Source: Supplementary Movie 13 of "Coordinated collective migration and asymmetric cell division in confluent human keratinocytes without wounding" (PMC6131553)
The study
The authors grow confluent sheets of human HaCaT keratinocytes, without making a wound. They make the cells quiescent by removing serum for 2-3 days, then give serum back, and study cell movement and cell division, with untreated, unsynchronised cells as a comparison.

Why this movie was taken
It is one of two movies (13 and 14) cited together where division orientation is compared between serum-starved, re-stimulated cells and untreated cells. The available text does not say which is which; this one is probably the serum re-stimulated sheet, but that is unsure. Red is mCherry-Histone H2B, which labels chromatin (nuclei and mitotic chromosomes); gray is DIC (transmitted light), which shows cell outlines. Single panel. The clock printed in the frames runs from 0 to 188 min; how this relates to the time of serum addition is not stated for this movie. No scale is given.

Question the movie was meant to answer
How are cell divisions oriented across the sheet, relative to one another and to any movement of the cells?

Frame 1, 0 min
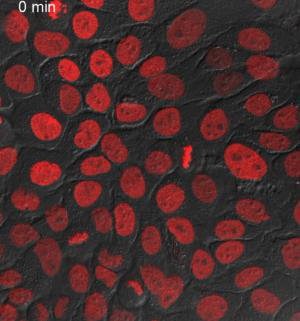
This is a confluent keratinocyte sheet in which each cell is held to its neighbours by junctions and to the substrate by adhesions, yet can still crawl and divide. A dividing cell condenses its chromosomes, lines them up on a metaphase plate, and separates them along a spindle roughly perpendicular to that plate. In other epithelia, cell shape, junctions and tension steer the spindle through cortical pulling forces on astral microtubules. The movie asks whether divisions share an axis, and whether that axis follows cell movement. Serum return after starvation can push quiescent cells back into the cycle, but this sheet's treatment is uncertain.

The sheet is already proliferating. Most cells are in interphase, their H2B-filled nuclei smooth and punctuated by dark nucleoli, but three hold compact plates and a fourth, at the sheet's imaged edge, has condensed, scattered chromosomes, probably in prometaphase. The plate near the largest bright nucleus crosses the one among the small, dimmer nuclei at about 65°, and the third, in a visibly rounded cell, is oblique in another direction. The spindles therefore share no common axis yet, although metaphase spindles can still rotate. The DIC ridges, many running obliquely, suggest overlapping cell margins, but one frame cannot reveal migration.

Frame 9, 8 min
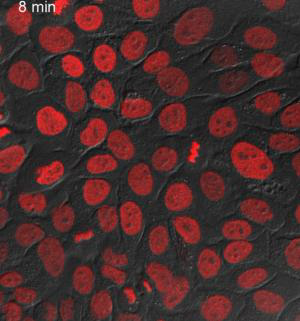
The sheet is moving while its cells divide. Most nuclei drift together from the side crowded with small nuclei toward the largest nucleus, but by unequal amounts: central cells move about a quarter of a nuclear length and a few near the lower margin barely move. Stage drift alone would shift all cells equally, so the cells are probably crawling while coupled by junctions.

The rounded cell enters anaphase at about 5-7 min, after its oblique plate has turned slightly. Its sister chromatids, presumably freed by APC/C-triggered cohesin cleavage, part along an axis roughly 20-25° from the local drift, though one division cannot establish a rule. The two other plates persist about 60° apart, consistent with unfinished attachment or checkpoint silencing. The edge cell's scattered chromosomes gather into a compact mass, suggesting congression, while a previously smooth nucleus turns ragged and clumped, indicating late prophase or prometaphase. Mitotic entry is therefore continuing, but not synchronously.

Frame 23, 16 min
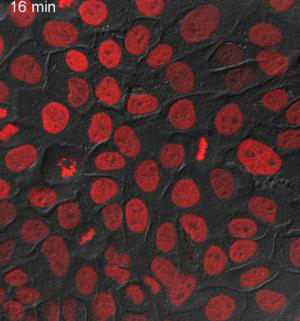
The ragged late-prophase cell commits to mitosis with a front and a back already visible in its chromatin. Its smooth nuclear outline is lost from about 11 min, indicating nuclear-envelope breakdown, and its border becomes rounder in DIC, consistent with cortical stiffening and weaker substrate adhesion. Its chromosomes form an oblique bar at 14 min, then by 16 min a loose ring whose open side faces away from the sheet's travel. The authors' arrow, laid across this cell at 9 min, points the same way. In other cells, centrosomes dent the nuclear envelope before breakdown (PMC10791920), so this side probably holds the nascent spindle; a fixed division axis cannot yet be read.

The plate among the small nuclei rotates from near-horizontal to about 45° after 12 min, so it now lies about 30° from the central plate, which barely turns, instead of about 70°. Cortical dynein pulling on astral microtubules could drive this, although rotation of the whole cell would look similar. The separated sister chromatids swell into smoother masses, indicating telophase. The sheet keeps drifting the same way, more slowly near its lower margin.

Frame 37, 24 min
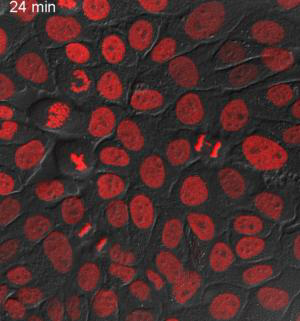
Two cells lose sister cohesion almost together, between about 19 and 22 min, fixing their division axes. In the cell among the small nuclei, the axis follows the plate's earlier rotation; in the one beside the largest nucleus, the spindle had barely turned. These axes, predicted to be 60-75° apart earlier, now lie within roughly 20-30° of each other. They lie about 80° and 45-50° from the local nuclear drift, which continues toward the largest nucleus and slightly upward. Two divisions may agree by chance, but they argue against a spindle simply following movement. A speck of chromatin between the central sister sets is probably a trailing arm or lagging chromosome.

Two neighbouring cells enter mitosis with the same polarity. One nucleus, already dented on its trailing side, breaks down by about 20 min into a crescent that still opens that way at 22-24 min; the authors' arrow across it at 19 min also points to the trailing side. The bright nucleus beside it dents on its trailing side at 20 min, then clumps as its cell rounds up. The adjacent prometaphase cell gathers its ring into an oblique, uneven bar, so congression is advancing but incomplete.

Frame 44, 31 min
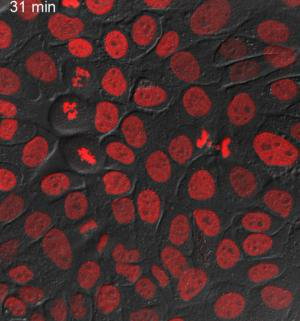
The central cell continues separating its sister chromatids, widening the gap by roughly 40% while largely holding its axis, which argues for an anaphase spindle still elongating. Chromatin specks persist between the sets. The sister sets among the small nuclei hardly separate further but become smoother, indicating telophase; their axis turns about 10° more, so the two divisions are now less closely aligned.

The bright prophase nucleus breaks down at about 25-26 min as its cell rounds fully. Its chromosomes form a crescent, then a tight cluster by 30-31 min, overtaking the neighbour that broke down earlier and still holds an irregular ring. In other cells, such rings form around a nascent spindle, so the neighbour's spindle may be tilted or seen end-on.

The oldest prometaphase cell compacts its plate, then turns it slightly by 31 min. A spindle perpendicular to that plate would roughly parallel the continuing drift, unlike the two recent divisions, but it may still rotate.

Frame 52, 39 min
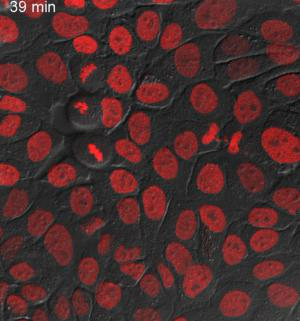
The cell that held a chromosome ring resolves it into a metaphase-like plate. The ring opens into a bent bar at about 32 min, which consolidates and leans over by 39 min. A tilted spindle swinging into the plane of the sheet would explain this, although congression may contribute. The bright-nucleus cell's chromosomes tighten at 34-35 min, then look loose again, so its earlier apparent lead was not a settled plate. Its rounded body shifts farther than its neighbours, leaving a flat strip behind, while the adjacent interphase nucleus becomes indented where they meet. Mitotic cortical tension and pressure are probably pushing on that neighbour.

The oldest plate turns another 10-15° but has not separated. Its predicted spindle still roughly follows the drift, whereas the former ring cell's would lie nearly perpendicular to it, so shared movement and proximity have not imposed one axis.

The central sister sets barely separate further and grow plumper, suggesting that anaphase is giving way to telophase, with chromatin specks still between them. The lower daughters' nuclei continue to swell.

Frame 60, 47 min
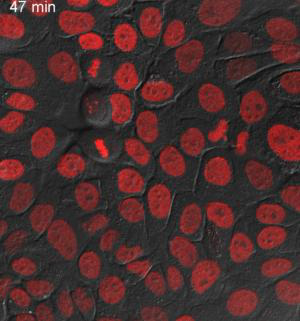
The highly rounded cell does not lose its chromosomes but probably carries them out of the optical section. Its H2B mass shrinks from about 42 min and drops to faint specks at 46-47 min, with no sister sets appearing and the cell body still intact. Rounding that lifts the cell, or a tilting spindle, would explain this; a slight focus change may contribute. The earlier tight-then-loose appearance may therefore have been a shifting slice rather than real loosening. The neighbouring nucleus stays indented, so pressure between them probably persists, while the edge of the flat strip fades.

The former ring cell's plate turns steadily by about 20°, becoming nearly upright, while the oldest plate steepens only slightly. Their predicted spindles, almost perpendicular at 39 min, now differ by roughly 50° and straddle the drift, but neither cell has entered anaphase to fix its axis.

The central daughters hold their distance, supporting telophase. A faint strand of chromatin still hangs from one of them toward its sister, so the material left between the sets has not been fully drawn in.

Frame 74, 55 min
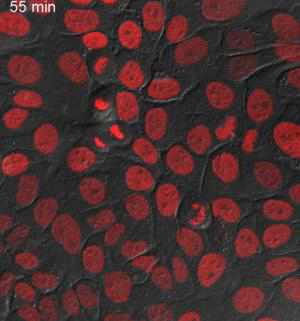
The oldest metaphase cell satisfies its spindle checkpoint and separates its sister chromatids between about 49 and 52 min, fixing its axis as predicted. One set moves up and ahead, the other behind, within roughly 15° of the sheet's continuing drift. The central telophase pair instead lies about 55-60° from this new axis and still some 50° from the drift, so alignment with movement is variable. The leading sister set looks larger, probably because the spindle is tilted out of the imaging plane.

The highly rounded cell's chromosomes return as faint patches at 52 min and a dense mass by 55 min, supporting the idea that they had left the optical section. The mass could be a tilted plate or one sister set of an out-of-plane anaphase. Above it, the former ring cell's plate swings back obliquely and broadens, so its spindle has not settled.

Among the lower-central cells, another enters mitosis: it rounds as its nucleus turns ragged, and by 53-55 min loose chromosomes form a crescent. This crescent opens toward the cell's trailing side, as the authors' arrow across it at 53 min also shows, so it repeats the polarity of the earlier prometaphase crescent.

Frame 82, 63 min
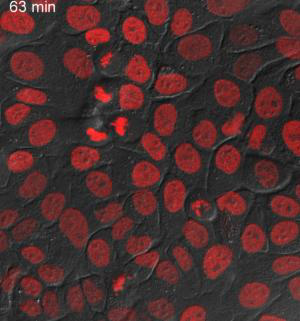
The recently divided cell carries its anaphase onward: the spacing of its sister chromatid sets grows by about a fifth from 55 to 60 min, then stalls. Spindle elongation and levelling of a tilted spindle probably both contribute, since the trailing set now looks as large as the leading one. The axis flattens by nearly 10° and stays close to local drift. An interphase nucleus behind it slips backward against that drift, perhaps displaced by local pressure.

The highly rounded neighbour's chromosomes still fluctuate in apparent size without resolving into sister sets, so its stage and axis remain unreadable.

A cell near the lower margin enters mitosis quickly: its nucleus becomes ragged at 58 min, loosens by 60 min and forms an oblique bar by 62 min, perhaps an early plate or a ring seen edge-on. The lower-central prometaphase cell instead closes its crescent into a ring at about 59-60 min and contracts it, so its spindle may point toward the viewer. The central daughters' nuclei keep smoothing, while the former ring cell remains undivided.

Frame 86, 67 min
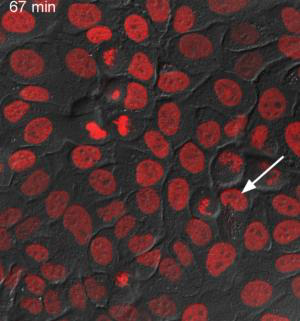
Two adjacent cells beside the central daughters commit to mitosis almost together, and both are dented on the same side. In one, a nucleus that still showed nucleoli turns granular at 64 min, becomes indented from its trailing side by 66 min and is a loose, curved cluster of chromosomes in a visibly rounded cell at 67 min. Its already bulging neighbour loses its smooth outline from about 64 min and becomes a dim crescent by 67 min, probably partly above the optical section. The authors' arrow lies across this second cell and points opposite to the sheet's travel. Nuclear-envelope breakdown fits both; the shared dent would suit centrosomes sitting behind each nucleus, which H2B does not show. Shared birth or cell-cycle timing could explain the pairing.

The lower-margin cell's bar shrinks to a compact cluster at 66-67 min, so its spindle was not settled. The former ring cell's plate swings back upright, bringing its predicted spindle nearer the drift. The highly rounded cell's chromosomes again fade to a spot, still without a readable axis. The latest anaphase pair keeps its spacing and flattens only slightly more.

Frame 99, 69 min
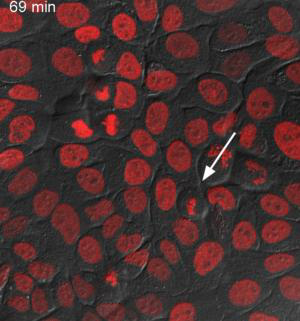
The lower-central prometaphase cell brings its chromosomes into an edge-on plate. Its open C at 67 min becomes a narrow, nearly upright bar by 69 min. This supports the earlier idea of an end-on spindle, now probably swinging into the sheet while congression continues. The predicted axis would lie near the earlier drift, but the plate is too new to be called fixed.

Of the newly mitotic pair, one cell spreads its chromosomes into separate clumps and the other arranges its own as a curved band, as expected when microtubules begin capturing them. The authors' arrow now lies across the cell with the curved band and points to the band's open side, again opposite to the sheet's travel. Both cells of the pair therefore enter mitosis with the same front-to-rear polarity. The highly rounded cell's chromatin returns as a notched mass, and the former ring cell's plate leans again; neither axis is settled. The latest sister sets barely separate further.

All cells jump together by about half a nuclear length, in one step and against the drift, including the slow lower margin, so this is stage movement rather than migration.

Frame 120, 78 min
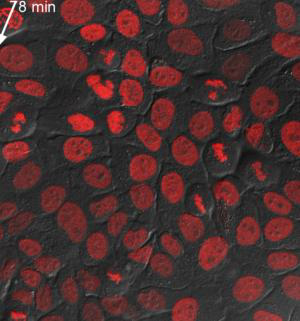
Three neighbouring mitotic cells now hold nearly parallel plates. In the newly mitotic pair, microtubules are probably completing congression: one cell gathers its clumps through an arc and a ring by 73-75 min, then both show steep, oblique bars by 78 min. The lower-central cell's plate meanwhile leans the same way. Their predicted spindles lie within roughly 15° of one another and about 20° of the local drift, the strongest local alignment so far. Shared tension or cell shape could explain it, but none has entered anaphase, and earlier plates rotated.

The highly rounded cell brings a second chromatin mass into view from 73 min, making an out-of-plane anaphase more likely than a tilted plate, although a bent plate remains possible. The latest sister sets swell and smooth into telophase nuclei.

Mitotic entry continues in two more cells: both nuclei turn granular, lose their outlines by about 73 min and become prometaphase clumps. The former ring cell remains undivided.

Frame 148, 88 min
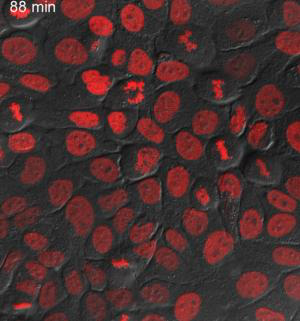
The long-delayed former ring cell finally enters anaphase, between 78 and 81 min. One sister set becomes a crescent, then a compact oval, while its partner stays faint on the far side, so the spindle is probably tilted out of the sheet. The visible axis lies about 50° from the drift, though the tilt makes it approximate. The highly rounded cell's notched chromatin closes into two smooth, touching lobes, supporting an overlapping, out-of-plane division now in telophase.

The parallel trio does not stay locked. Two cells hold steep plates, but the lower one swings its plate to about 45° by 82-85 min, then thickens it by 88 min, probably on the point of separating. The two cells in prometaphase at 78 min build near-upright plates by 81 min, while two lower-margin cells hold near-horizontal bars. Alignment is thus at most local.

Mitotic entry continues with a shared polarity. Two more nuclei break down by 82-85 min; the one beside the touching lobes first folds around a deep notch on its trailing side, then becomes a C and a ring, while the other forms an uneven bar. The authors' arrows across both point backward along the sheet's path. A central nucleus turns ragged by 88 min.

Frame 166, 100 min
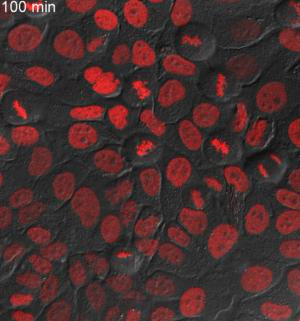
Two members of the parallel trio lose sister-chromatid cohesion and fix closely matching division axes. The lower cell enters anaphase at 89 min, despite its earlier plate swing, and its neighbour at about 97 min; by 100 min their axes differ by less than 10°. The third cell's plate swings obliquely by 94 min, so its predicted spindle now roughly matches them: the divergence noted at 88 min was temporary. Shared tension or cell shape could guide this, but synchronised division is not needed. Both axes lie within about 20° of the local drift over the preceding 20 min, while the sheet as a whole is turning its path more steeply toward its upper edge.

Elsewhere, orientations differ. A lower-margin cell appears to have divided almost at right angles to its former horizontal plate. Near the sheet's upper edge, one plate turns near-horizontal beside an almost upright one. The ragged central nucleus, marked by the authors' arrow at 89 min, breaks down by 91 min toward the leading side of its cell, and its chromosomes gather into a bar by 97 min. The cell above it turns a ring, through an arc, into a bar leaning the other way. Alignment therefore remains local.

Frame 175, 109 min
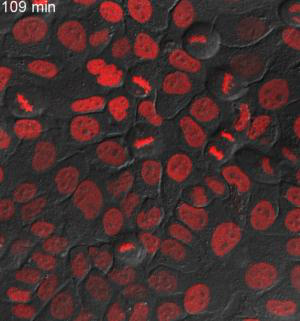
The third member of the aligned group loses sister-chromatid cohesion, completing three neighbouring divisions whose axes broadly agree. Its chromosomes look ring-like at 105 min, open into two facing arcs by 106-107 min and are clearly separate sets by 109 min. The ring is probably a tilted plate splitting, or early anaphase seen obliquely. Its final axis matches the earlier prediction, so the local alignment was not just a metaphase coincidence. The agreement loosens, however: the preceding anaphase pair separates about 40% further while its axis flattens by about 13°, leaving the three spread over roughly 30°. All lie within about 25° of the local drift. Nuclei cover very unequal distances over these minutes, so most of that drift is migration, not stage movement.

The two cells congressing farther back tighten their plates, one after briefly showing a ring again at 103 min with a few chromosomes probably still unaligned. Their predicted spindles differ by roughly 50-55°. The two upper plates remain almost perpendicular, so no axis is shared across the sheet.

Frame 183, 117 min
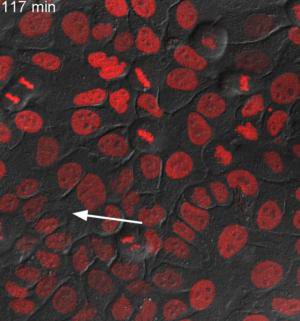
The cell at the sheet's imaged edge loses sister-chromatid cohesion at about 112-114 min. Its plate thickens, opens into a hollow ring whose rim chromosomes part last, then resolves into two bars. This supports the earlier reading of a ring as a splitting plate.

The two cells farther back bring their spindles closer together. One turns its plate about 50° over the interval; the other gathers its last stray chromosomes into a tight plate and turns more modestly. Their predicted axes, 55-60° apart at 109 min, now differ by only about 20-25° and bracket the edge cell's division axis. The latest of the earlier trio also separates its sets about 60% further, along a nearly parallel axis. Drift is broadly similar in direction but uneven, so shared tension is plausible but unproven.

Alignment still fails elsewhere: the lower-margin cell divides along a steeply different axis at about 116 min, while the upper round cell's plate blurs and foreshortens, probably tilting.

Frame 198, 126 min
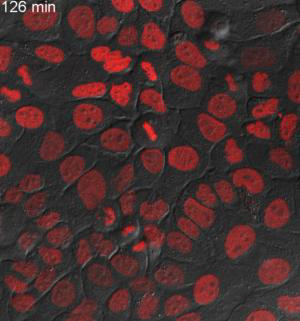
Two upper cells carry divisions through that were hidden by tilt. In one, a partner chromatid set appears at 123 min and is a distinct bar by 126 min, about one nuclear width away, while the visible set plumps. That spacing is too wide for cohesion to have just been lost, so the near-upright "plate" of 117 min was probably already one sister set. Its axis runs near the rightward, slightly upward local drift. The neighbouring round cell condenses to one bar as its body shifts away; its partner set is probably out of focus.

The two metaphase spindles farther back become nearly parallel: the lower plate steepens by about 20-25° while the upper one thickens, and neither separates. The lower-margin pair roughly doubles its spacing by 121 min, then slows, along an axis 60-70° from drift. Beside it, a nucleus turns granular at 119 min and breaks down by 121 min into a prometaphase crescent that opens toward its trailing side.

The cells ahead and behind now differ more in direction than in speed: those on the leading side move mostly sideways, those behind mostly toward the sheet's upper edge. One stage movement cannot produce both, so the cells are migrating and the sheet between them is lengthening.

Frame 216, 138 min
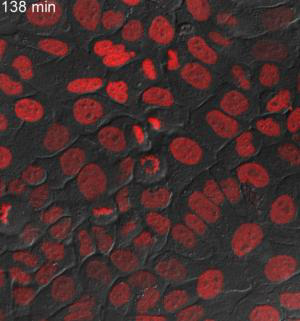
The two neighbouring metaphase cells lose sister-chromatid cohesion almost together, between 126 and about 129-130 min, and fix nearly parallel axes. Their metaphase alignment therefore survives into division, with the axes only about 15° apart. Each pair slows after a fast early separation, the lower pair stalling by 135 min. By 138 min that cell's daughters are rounding apart in DIC, suggesting cytokinesis.

Both axes lie along the direction in which cells ahead advance while those behind barely move forward. The sheet may be stretching here, so tension could guide spindles, though passive cell shape would fit as well.

The upper round cell's missing partner emerges, and both sets become smooth nuclei. This confirms an out-of-focus sister set, but on a steep axis unlike its neighbours'. Among the small nuclei, the crescent congresses into a near-horizontal plate, predicting another steep spindle, so alignment remains local.

Just below the parallel pair, another nucleus breaks down by 132 min and its chromosomes form a crescent, then a ring: mitotic entry continues.

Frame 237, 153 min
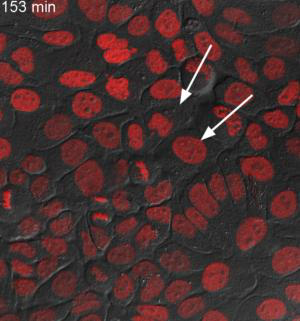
The cell among the small nuclei loses sister-chromatid cohesion at about 146-149 min. Its two sets separate along the predicted steep axis, so the nearby parallel divisions have not imposed their direction on it; instead its axis lies within about 15° of the local drift, which has itself turned toward the sheet's upper edge. The prometaphase ring cell takes the other course: its ring persists to 143 min, then resolves into a steep bar, consistent with an end-on spindle swinging into the sheet. If that plate holds, its spindle would run within about 30-40° of the divided pair above it, whose daughters move further apart and smooth their chromatin.

Under this shared upward drift, nuclei ahead move forward while some behind slip slightly back, so the sheet still lengthens sideways, more slowly than before.

Mitotic entry continues. A lower cell rounds by 141-142 min, before its nucleus breaks into dim clumps. Two neighbouring upper cells change later: one draws in its border from 149 min and turns ragged, while the other's intact nucleus bends by 151 min around a notch on its trailing side. The authors' arrows lie across both cells and point to that side, as in earlier entries.

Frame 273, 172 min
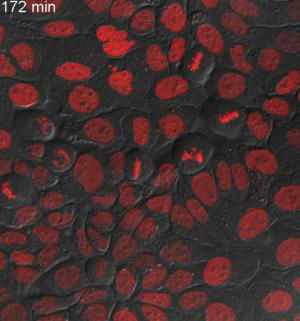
Three neighbouring cells build spindles at different rates without yet adopting one axis. The upper rounded cell gathers its chromosomes into a steep plate by 160 min and holds it to 172 min, whereas the cell below passes from a crescent through an arch to a near-horizontal plate. Their predicted spindles differ by about 40-45°. The smooth nucleus at one arrow tip dents on its trailing side at 159-160 min and breaks down; its chromosomes form a crescent opening that way, then a ring at 165-166 min that collapses into uneven clumps, probably an end-on spindle tilting as congression proceeds.

The earlier ring cell keeps its steep plate within roughly 20°, still predicting a spindle close to the stretch direction, but has not separated. Behind it, the cell at the imaged edge swings its near-upright plate to an oblique one, while two neighbours newly condense their chromosomes, one of them into a crescent that also opens backward. The small-nuclei daughters smooth into interphase-like nuclei.

Nearly all nuclei now drift toward the sheet's upper edge, at speeds that differ about twofold. Lengthening across the field has faded to about 1%, so stretch is a weaker candidate cue than before.

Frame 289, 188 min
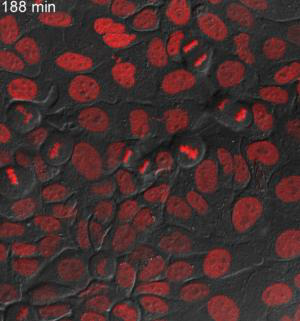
Three nearby cells lose sister-chromatid cohesion between about 183 and 188 min, and their division axes fall within roughly 25° of one another. The earlier ring cell fixes its predicted axis first, with two bars apparent by 185 min. The two upper cells follow by 188 min, after late plate turns of about 30° each. The near-horizontal plate swings up by 183 min, so the difference of about 40-45° predicted at 172 min was not the final one. Spindle rotation just before anaphase therefore seems to settle the alignment, perhaps through cortical pulling cued by shape or tension.

The fourth cell, between them, keeps an uneven plate predicting a nearly perpendicular spindle, so alignment remains incomplete. The two cells farther back gather their chromosomes into bars, and two lower-margin cells round up and condense chromatin. Beaded chromatin still joins the two daughters of the lower parallel division of 130 min, which are now interphase-like, so it is probably an unresolved chromatin bridge.

Nuclei move toward the sheet's upper edge at speeds that differ about twofold, so this is not stage movement alone. The three axes cross that drift at about 40-70°, and lengthening of the field has stopped, so neither movement nor stretch simply sets them.

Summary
This confluent keratinocyte sheet divides and moves at the same time. Interphase cells round up, condense their H2B-labelled chromosomes, gather them into plates, often through crescents and rings, then separate the sisters. Cortical dynein pulling on astral microtubules probably turns the spindles, although whole-cell rotation is possible.

The sheet covers about 1.5 nuclear lengths per hour at first, toward the largest nucleus, then turns: by the end it moves toward its upper edge. Unequal speeds and directions show migration; the single jump at 67-69 min is stage movement. The sheet lengthens sideways, most clearly at 109-153 min, and this fades by 172 min.

Entry into mitosis is polarised. Nuclei notch, then break into crescents, on the side facing away from travel. The authors' arrows lie across cells at this moment: all 16 that I could compare with local drift point backward, on average 150° from it. Later plates swing, so this polarity does not fix the final axis.

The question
The movie answers this partly. Neighbouring divisions often align locally (89-109, 126-130 and 183-188 min), but the sheet has no single axis; the divisions at 116 and 146-149 min and the crosswise plate at 188 min show the limits.

Movement biases the axis at most. About half of some 18 readable divisions lie within 30° of local drift, including the 89-109 min group and the steep division at 146-149 min, which follows the drift as it turns; one of the 19-22 min pair and the 183-188 min group cross it. What follows movement much better is the polarity at mitotic entry. In the companion movie 14 the sheet barely moves and its arrows point in scattered directions, so this one is probably the serum re-stimulated sheet. In the same cell type, serum return sets quiescent sheets moving and divisions surge 24-30 h later (PMC9371707). Tension as the cue remains untested here.

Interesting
1. The backward notch probably marks the centrosomes: they dent the nuclear envelope before breakdown in other cells (PMC10791920), and the study's supplementary text says nuclear-to-MTOC polarity reverses just before division. The notch is visible; its cause is not, since H2B does not label centrosomes. Seven of 13 divisions ended within about 25° of their arrow or its reverse, the others 50° or more away. Live centrosome imaging through metaphase would show when the polarity is lost.

2. Chromatin lingers between central sister sets from 24 to about 55 min, and beaded chromatin still joins the daughters of a 130 min division at 188 min. These could be lagging chromosomes or bridges, perhaps reflecting HaCaT genome instability. Centromere, lamin and BAF labelling would distinguish them.

3. Mitotic duration varies: most cells take 30-45 min from envelope breakdown to anaphase, but the former ring cell takes about 60, with its spindle tilted out of the sheet. Attachment errors, tilt or crowding could prolong checkpoint signalling. Live Mad2 and tubulin reporters at different cell densities would test this.

